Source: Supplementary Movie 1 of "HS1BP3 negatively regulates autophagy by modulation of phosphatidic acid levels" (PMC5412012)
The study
The authors ask how the formation of autophagosomes is regulated in human cells, focusing on the PX domain protein HS1BP3, membrane lipids and the membranes that contribute to autophagosomes.

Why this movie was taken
To follow an early autophagy protein live together with an autophagosome marker and an endocytic cargo. HEK293A cells were transiently transfected with GFP-Atg16L1 (green, autophagy protein) and mCherry-LC3B (red, autophagosome marker), then starved for 1 h in EBSS containing transferrin-Alexa Fluor 647 (grey, taken up by cells and used as a label for recycling endosomes). No HS1BP3 knockdown or overexpression is mentioned. Confocal, single plane, 63x objective. Four panels: grey top left, red top right, green bottom left, merge bottom right. Red arrows were added by the authors. One image every 5.3 s, 56 frames, about 5 min; played at 12 frames per second. No clock or scale bar is visible. In the last frame the lower part of each panel is black.

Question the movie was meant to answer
How do the Atg16L1, LC3B and transferrin signals relate to each other in position and over time in starved cells?

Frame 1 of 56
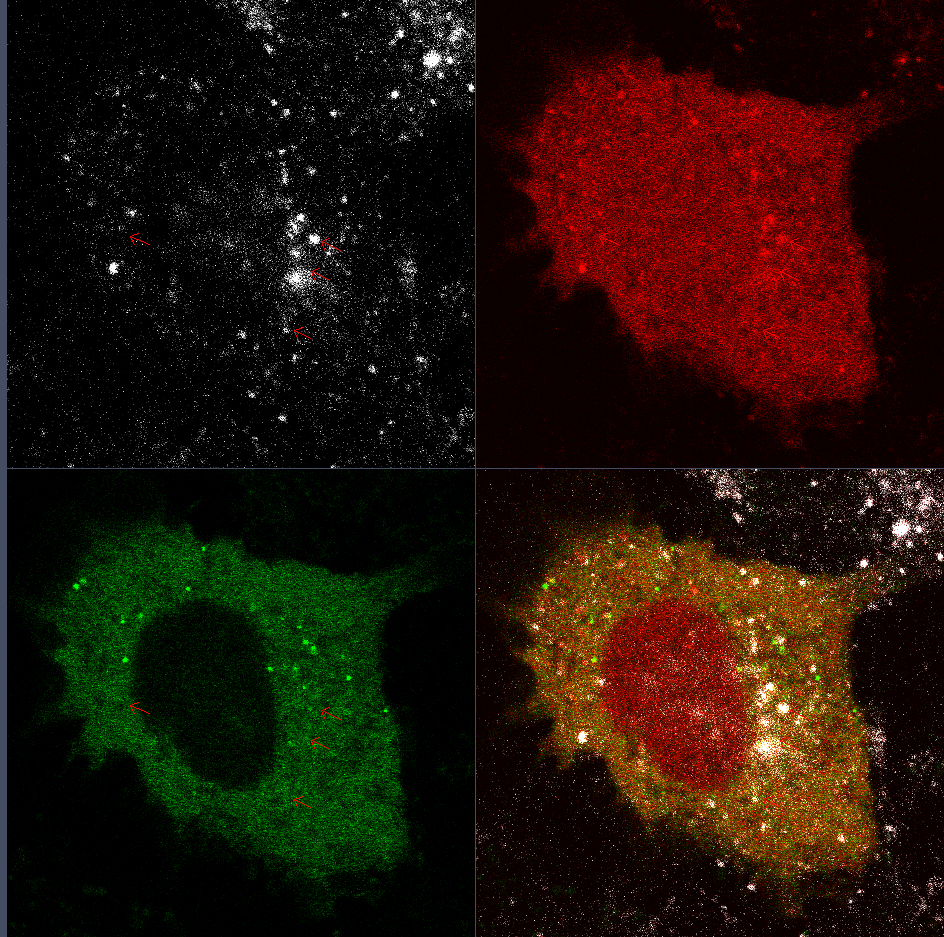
This starved HEK293A cell is equipped to make autophagosomes, and the experiment asks whether recycling-endosome membranes meet that machinery. In other work, Atg16L1 with Atg5-Atg12 directs the coupling of LC3 to lipid on the growing phagophore, then mostly leaves before closure, while LC3 stays on the finished autophagosome. Atg16L1 also travels on vesicles from the plasma membrane, which meet ATG9 vesicles in recycling endosomes (PMC3791395), so its puncta need not all be phagophores. Transferrin enters with its receptor and returns to the surface through early and recycling endosomes.

Here most Atg16L1 is cytosolic and kept out of the nucleus, but a dozen or more small puncta show a fraction concentrated on probable membranes. LC3B fills cytoplasm and nucleus, with only a few faint spots, so most is probably still the soluble, unlipidated form despite an hour of starvation. Transferrin gathers in a cluster beside the nucleus, probably the recycling compartment, with scattered peripheral endosomes. Most bright Atg16L1 puncta lie apart from transferrin, though some are close neighbours. Several LC3B spots coincide with the brightest transferrin structures, but transferrin spots in untransfected neighbours give almost the same proportion of signal, so bleed-through or autofluorescence is enough to explain them. One frame cannot distinguish lasting association from chance proximity; shared movement would be stronger evidence.

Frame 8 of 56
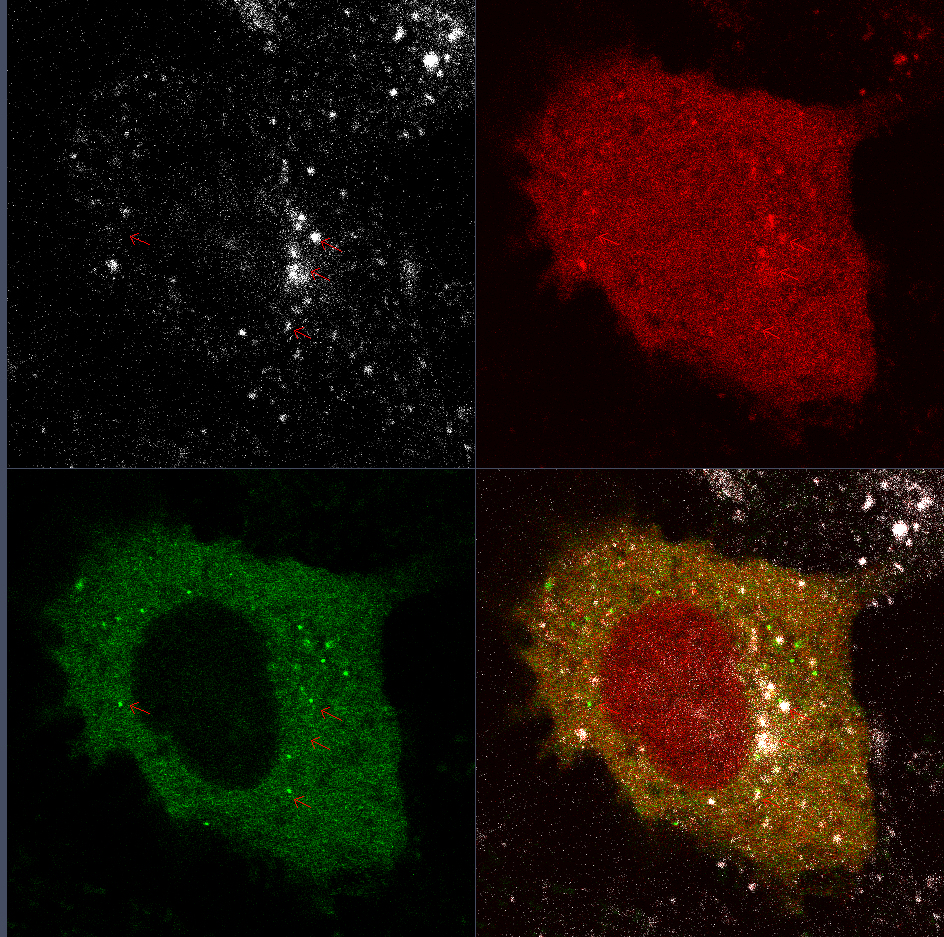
Atg16L1 is holding many of its sites while others turn over. Over about 37 s roughly two thirds of its puncta stay at or very near their starting places, as expected for tethered membranes or assembly sites, and the rest are lost or replaced. New puncta include one at the opposite side of the nucleus, present from the second image onward. In one confocal plane, these could be vesicle transport, movement into focus or fresh recruitment from the cytosol.

The brightest transferrin structures have also mostly held position, so this probable recycling compartment is a fairly stable hub. Below it, an Atg16L1 punctum appeared at about 25 s on a small transferrin endosome that was already there and has stayed, and another sits against a bright endosome at the cluster's edge. The punctum across the nucleus has no clear transferrin partner. Contact therefore looks selective, and shared movement is not yet shown.

LC3B remains mostly diffuse and gains no clear punctum at these contacts. At the lower edge of the nucleus, facing away from the cluster, a brief LC3B spot with little transferrin appears at about 15 s, is joined by Atg16L1 over the next 10 s, and both are gone by the end. That could be a short-lived phagophore passing through the plane.

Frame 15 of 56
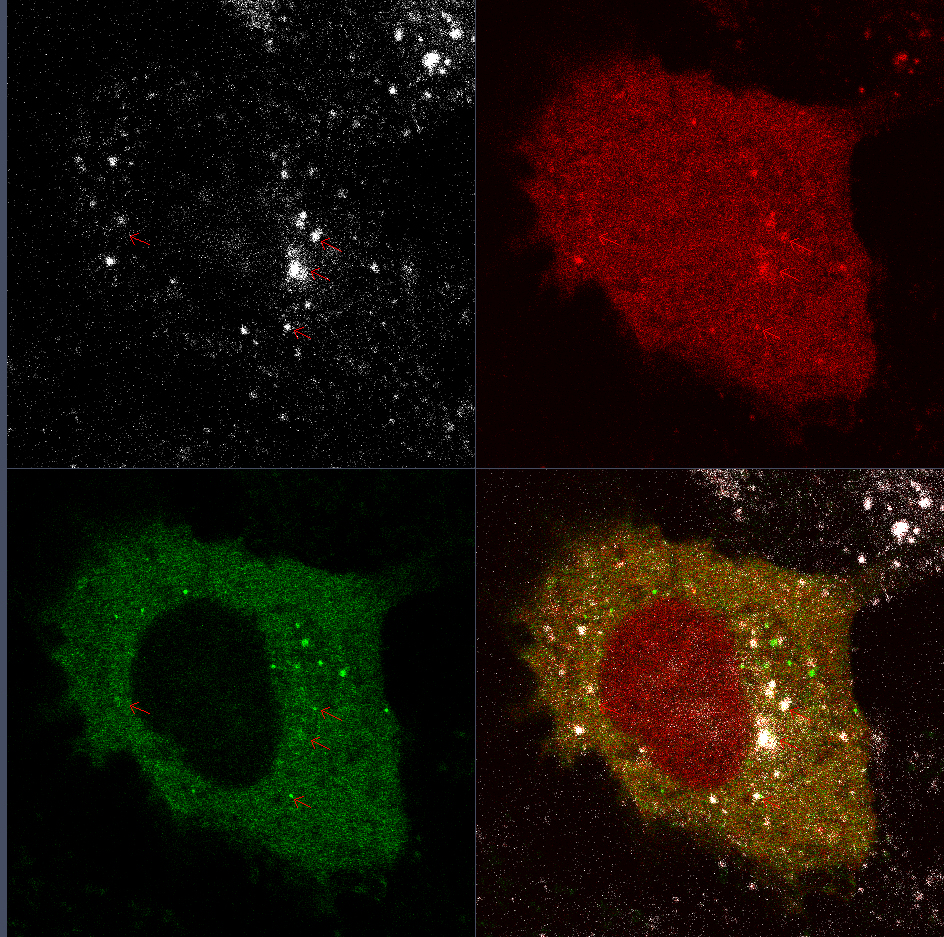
Atg16L1 behaves as two populations. Just over half of its puncta, including several between the perinuclear transferrin cluster and the cell edge, kept nearly the same positions for about 37 s, as expected if they are tethered or sit at assembly sites. Others turned over. The punctum across the nucleus faded almost completely, while one at the cell margin, seen at the start and then lost, came back at the same spot and stayed. Return to one place suggests a fixed site that crosses the focal plane or recruits Atg16L1 again.

Transferrin contacts also differ in lifetime. Below the cluster, the Atg16L1 punctum remains on its transferrin endosome, making chance passage less likely. Above it, a transferrin endosome next to a stationary punctum fades while Atg16L1 remains and brightens, so its signal does not simply follow the cargo.

Faint LC3B spots have formed at the pair below the cluster and on the largest perinuclear structure. Both sit on the transferrin, at no more than the proportion seen in untransfected neighbours, so bleed-through or autofluorescence is enough to explain them. Lasting Atg16L1 puncta without transferrin gain no LC3B.

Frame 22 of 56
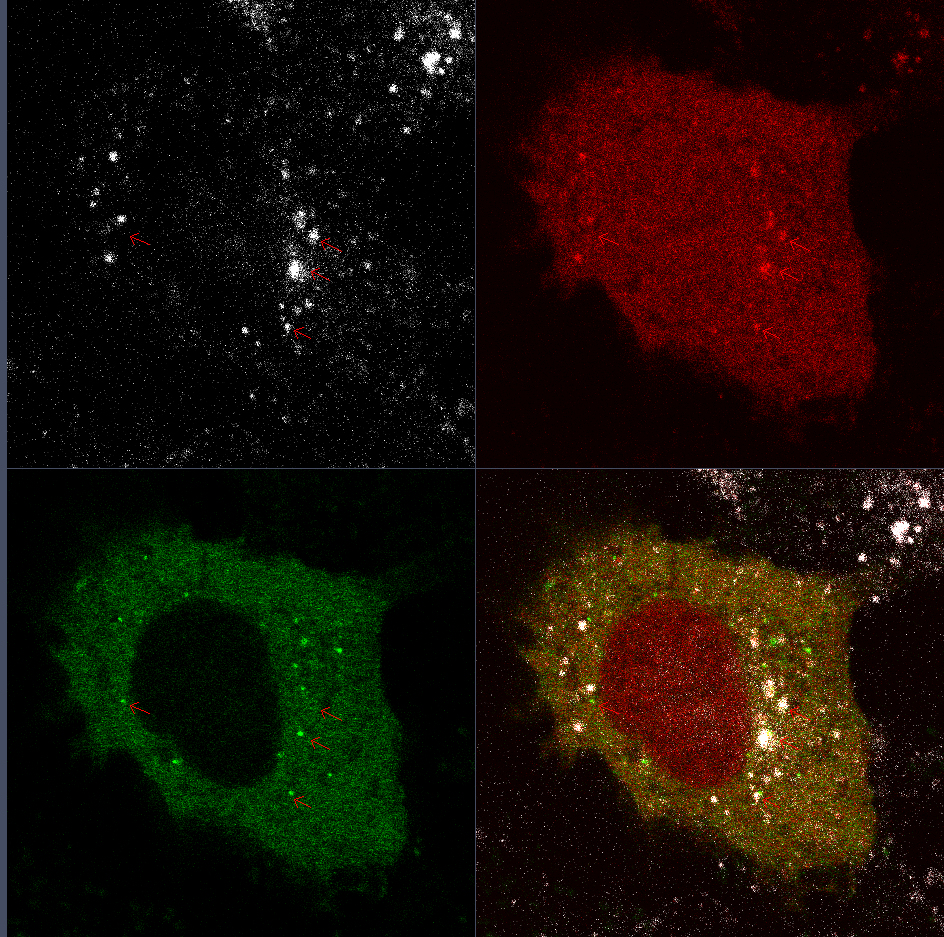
Atg16L1 is now contacting several transferrin endosomes. Across the nucleus from the main cluster, a transferrin endosome brightened first. An Atg16L1 punctum then appeared against its side and was still next to it at the end, which fits docking or local recruitment onto a nearby membrane. Within the first image of this interval a bright Atg16L1 punctum also settled on the edge of the largest perinuclear transferrin structure, and the pair below the cluster has now persisted through two intervals. Elsewhere Atg16L1 is no longer visible at the endosome it touched above the main structure, though another punctum now lies at the neighbouring endosome. Contacts therefore form and dissolve within tens of seconds, with a few lasting longer. Fewer than half of the puncta kept their place, and the margin site is empty again.

LC3B shows a faint spot at the brightened endosome, on the transferrin rather than the adjacent Atg16L1, and in the proportion expected from bleed-through. A different case appears at the lower nuclear edge away from the cluster: for the first 10 to 15 s Atg16L1 and an LC3B spot coincide there with almost no transferrin, and weaker LC3B remains when Atg16L1 drops. Cargo bleed-through cannot explain that spot, so it is a candidate phagophore.

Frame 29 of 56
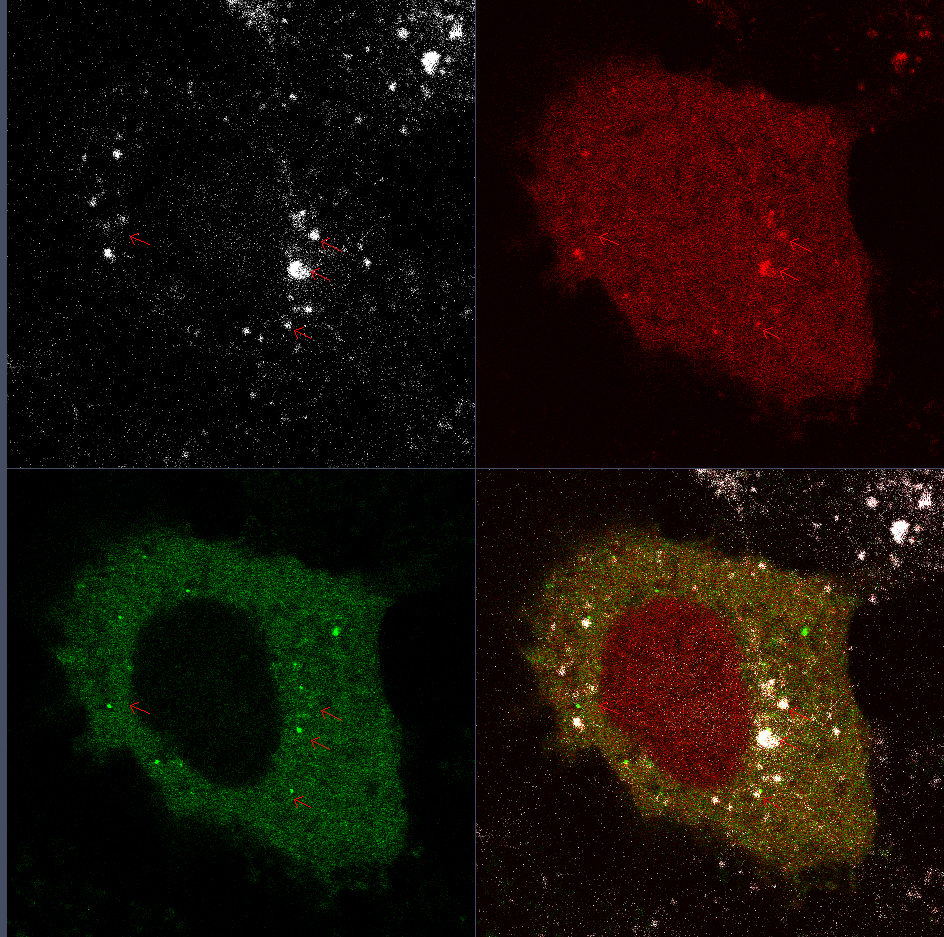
Atg16L1 is now holding several endosomal contacts while giving up others. Its punctum on the edge of the largest perinuclear transferrin structure has stayed throughout. The pair below the cluster has lasted about two minutes with Atg16L1 little changed. A smaller punctum also stays at an endosome just above. This persistence favours tethering or continuing local recruitment over chance encounter. On the far side of the nucleus, toward the upper margin, the order is reversed: a bright transferrin endosome has drifted up to a place where Atg16L1 was already sitting, and the two now touch, so here the cargo came to Atg16L1.

At the nuclear edge across from the cluster, the docking I suggested was brief: Atg16L1 is lost within about 5 s, the transferrin dims but remains, and a few images later another punctum appears nearer the next endosome toward the margin.

One Atg16L1 punctum drifted gradually toward the upper margin, ending larger and brighter without clear transferrin or LC3B. Transport, growth or better focus could explain this.

LC3B spots on bright transferrin strengthen, as one does in an untransfected neighbour, so they need not be LC3B. At the lower nuclear edge, however, a bright Atg16L1 punctum has returned with an LC3B spot in nearly every image and little transferrin, which keeps the phagophore reading alive.

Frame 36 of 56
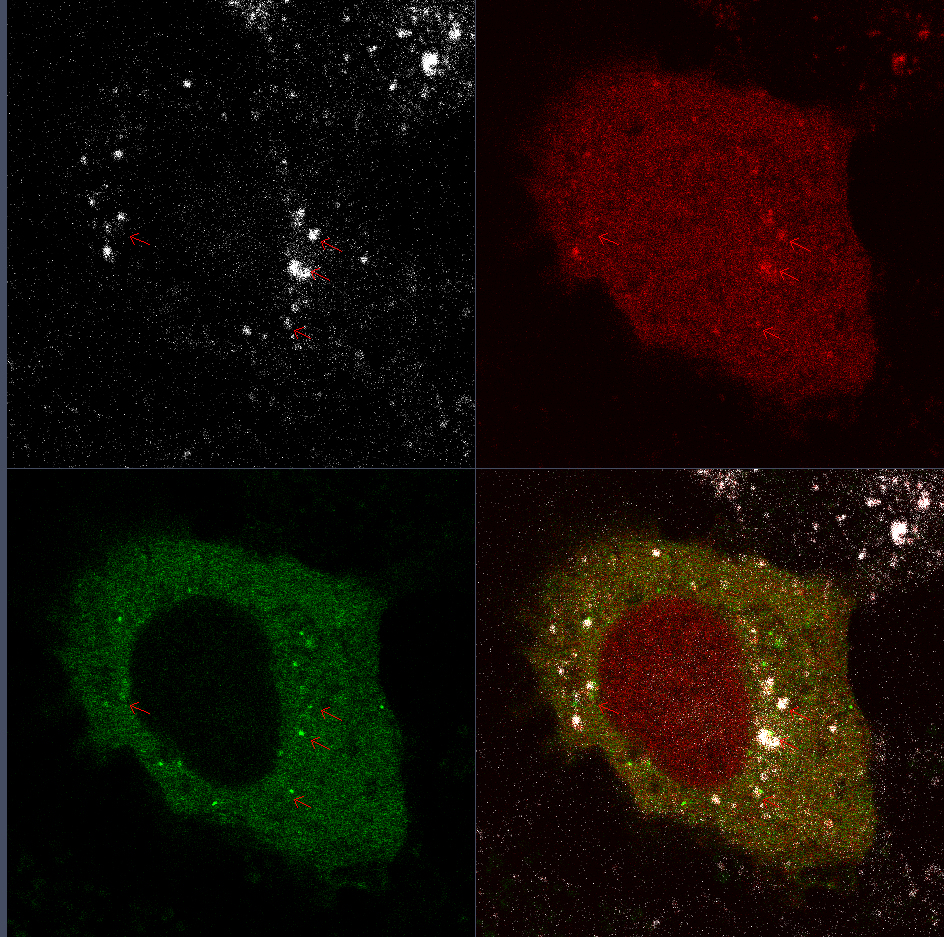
Atg16L1 is transported to one endosome while it stays attached, or is continually replenished, at others. Across the nucleus from the cluster, a punctum glides along the nuclear edge for about 25 s, covering roughly an eighth of the nuclear length, and overlaps the transferrin endosome there. It then dims, leaving weak Atg16L1 on either side of the endosome, while the transferrin, which had only dimmed, brightens again. Directed movement ending in contact fits a carrier moving along a track and docking.

The largest perinuclear transferrin structure goes from compact to two-lobed, and its Atg16L1 punctum stays along the edge, now near the junction of the lobes. Keeping contact through this change favours association over chance overlap. The second lobe could be a budding tubule or an endosome arriving alongside, which one plane cannot settle. The pair below the cluster persists at about two and a half minutes, and on the far side toward the upper margin Atg16L1 now overlaps the endosome that came to it. The enlarged punctum near the upper margin vanished within one image, which argues against steady phagophore growth there.

LC3B on transferrin dims slightly. At the lower nuclear edge Atg16L1 stays bright with an LC3B spot throughout and little transferrin, the clearest sign so far of LC3B on an Atg16L1 membrane.

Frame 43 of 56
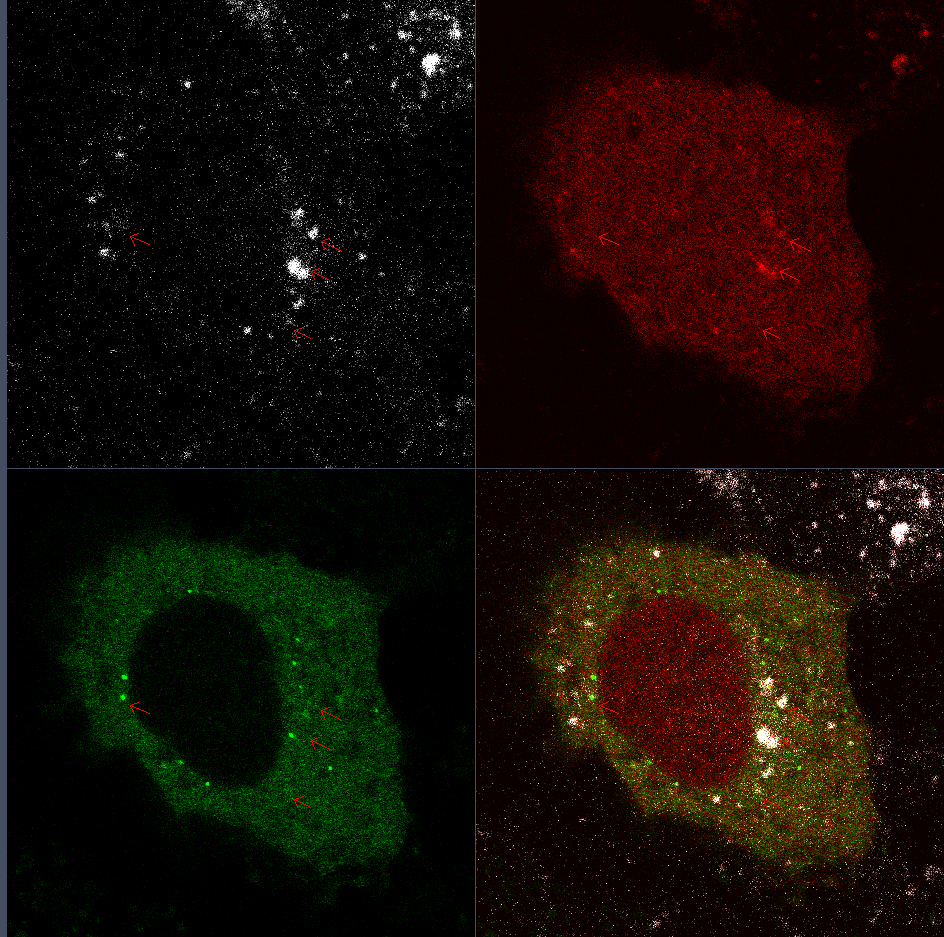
Atg16L1 is accumulating beside the endosome across the nucleus from the main cluster. Two bright puncta now sit along that nuclear edge, one on each side of where the carrier met the transferrin endosome. Transferrin there peaks in the first image, then falls to background within about 20 s. The three nearest transferrin endosomes keep their signal, so a general shift in focus is unlikely: this endosome moved out of the plane or lost its cargo, and Atg16L1 did not go with it. Atg16L1 therefore probably marks an adjoining carrier or a separate membrane domain rather than the whole endosome.

The largest perinuclear transferrin structure keeps its Atg16L1 punctum, now over the larger lobe nearer the nucleus. This suggests contact can shift along the membrane, though replacement by another punctum is possible. The long-lived pair below the cluster ends after about three minutes: Atg16L1 is last seen about 10 s before the end while its transferrin dims, consistent with separation or loss of focus. A bright punctum near the upper margin lasted only a few images, again suggesting transit through the plane.

At the lower nuclear edge the LC3B spot sinks into the cytosolic noise and Atg16L1 then weakens, so this candidate phagophore was lost, finished or left the plane. No clear LC3B accompanies the two new puncta yet.

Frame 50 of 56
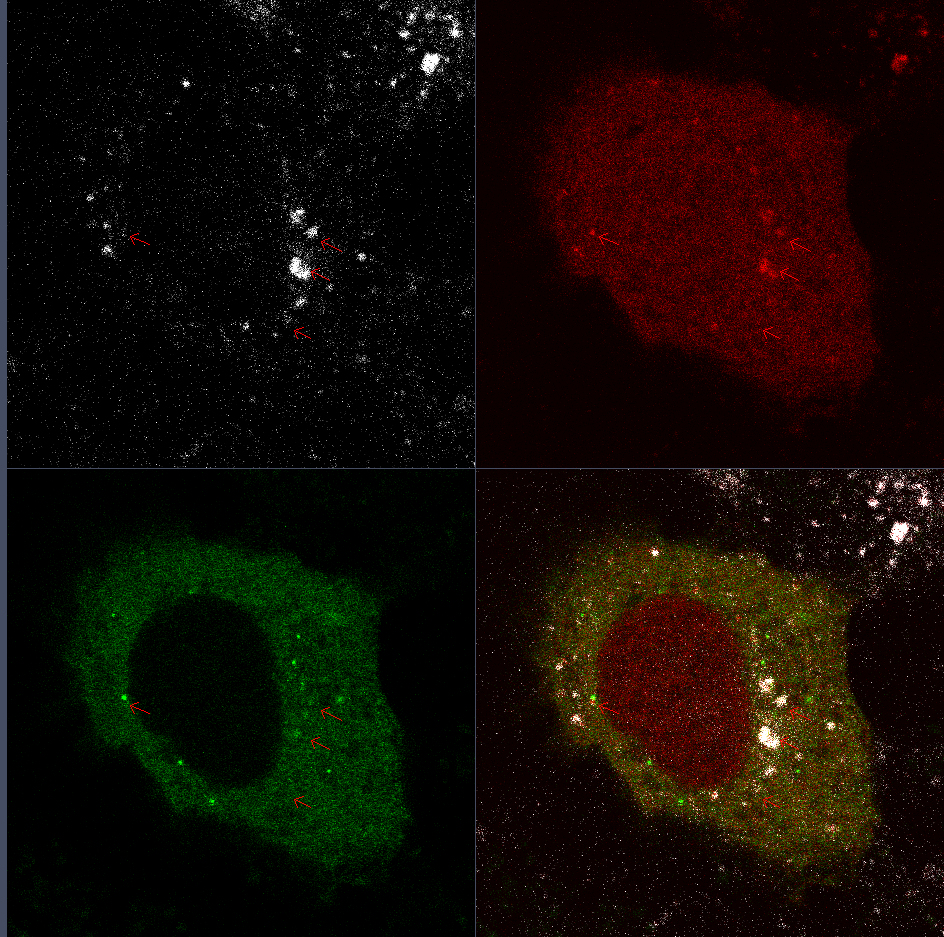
Atg16L1 is being released from or lost at some sites while others hold it. Of the two puncta at the nuclear edge across from the main cluster, the upper one disappeared within about 10 s while the lower stayed bright, so neighbouring sites behave independently. At the largest perinuclear transferrin structure, Atg16L1 fades within about 20 s to a trace, although the cargo stays bright and two-lobed. Loss of focus of the whole endosome is therefore unlikely; dissociation or departure of a small Atg16L1 carrier fits better. On the far side toward the upper margin, the paired transferrin and Atg16L1 both fade early. Several puncta between the main cluster and the upper cell margin barely moved and have no clear transferrin, so anchoring does not require a cargo-filled endosome.

An LC3B spot now lies almost at the lasting punctum across the nucleus, where transferrin is weak. It appears from the second image, recurs in most of the rest and is strongest at the end, well above the fluctuations of the cytosol. Bleed-through from cargo cannot explain it, and other bright Atg16L1 puncta carry none, so leakage from the Atg16L1 label is unlikely too. This makes it a candidate early phagophore. The LC3B-channel spots on bright endosomes still follow transferrin and probably do not report LC3B.

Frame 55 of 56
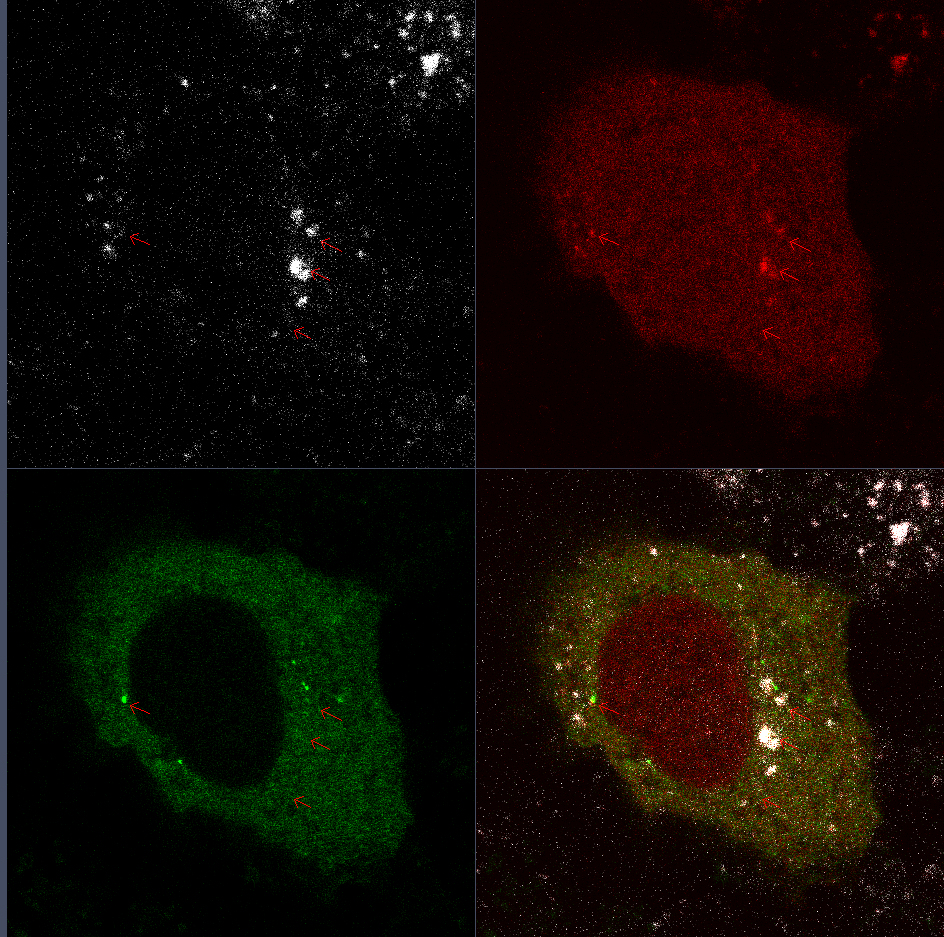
Atg16L1 is holding its place at the nuclear edge across from the main cluster, where the punctum persists through all 27 s and ends slightly larger and more elongated. Its signal grows while the cytosolic pool bleaches, so recruitment is continuing. The LC3B spot lies there in every image, clearly above the cytosol, while transferrin remains weak. This strengthens the candidate for an early phagophore, with LC3B probably being lipidated where Atg16L1 is recruited, although no separate, mature autophagosome appears.

In the main cluster, Atg16L1 strengthens between the two bright endosomes above the largest one, forming a short elongated patch; local recruitment or an arriving carrier could both do this. Other puncta, including one below the nucleus, disappear, so turnover remains site by site.

The LC3B channel is brighter on the nuclear-side lobe of the largest endosome, while no clear Atg16L1 punctum is left there. A large transferrin spot in an untransfected neighbour gives even more, so bleed-through or autofluorescence is the simpler reading. Together, the contacts fit recycling membranes meeting Atg16L1, but do not show membrane delivery to autophagosomes.

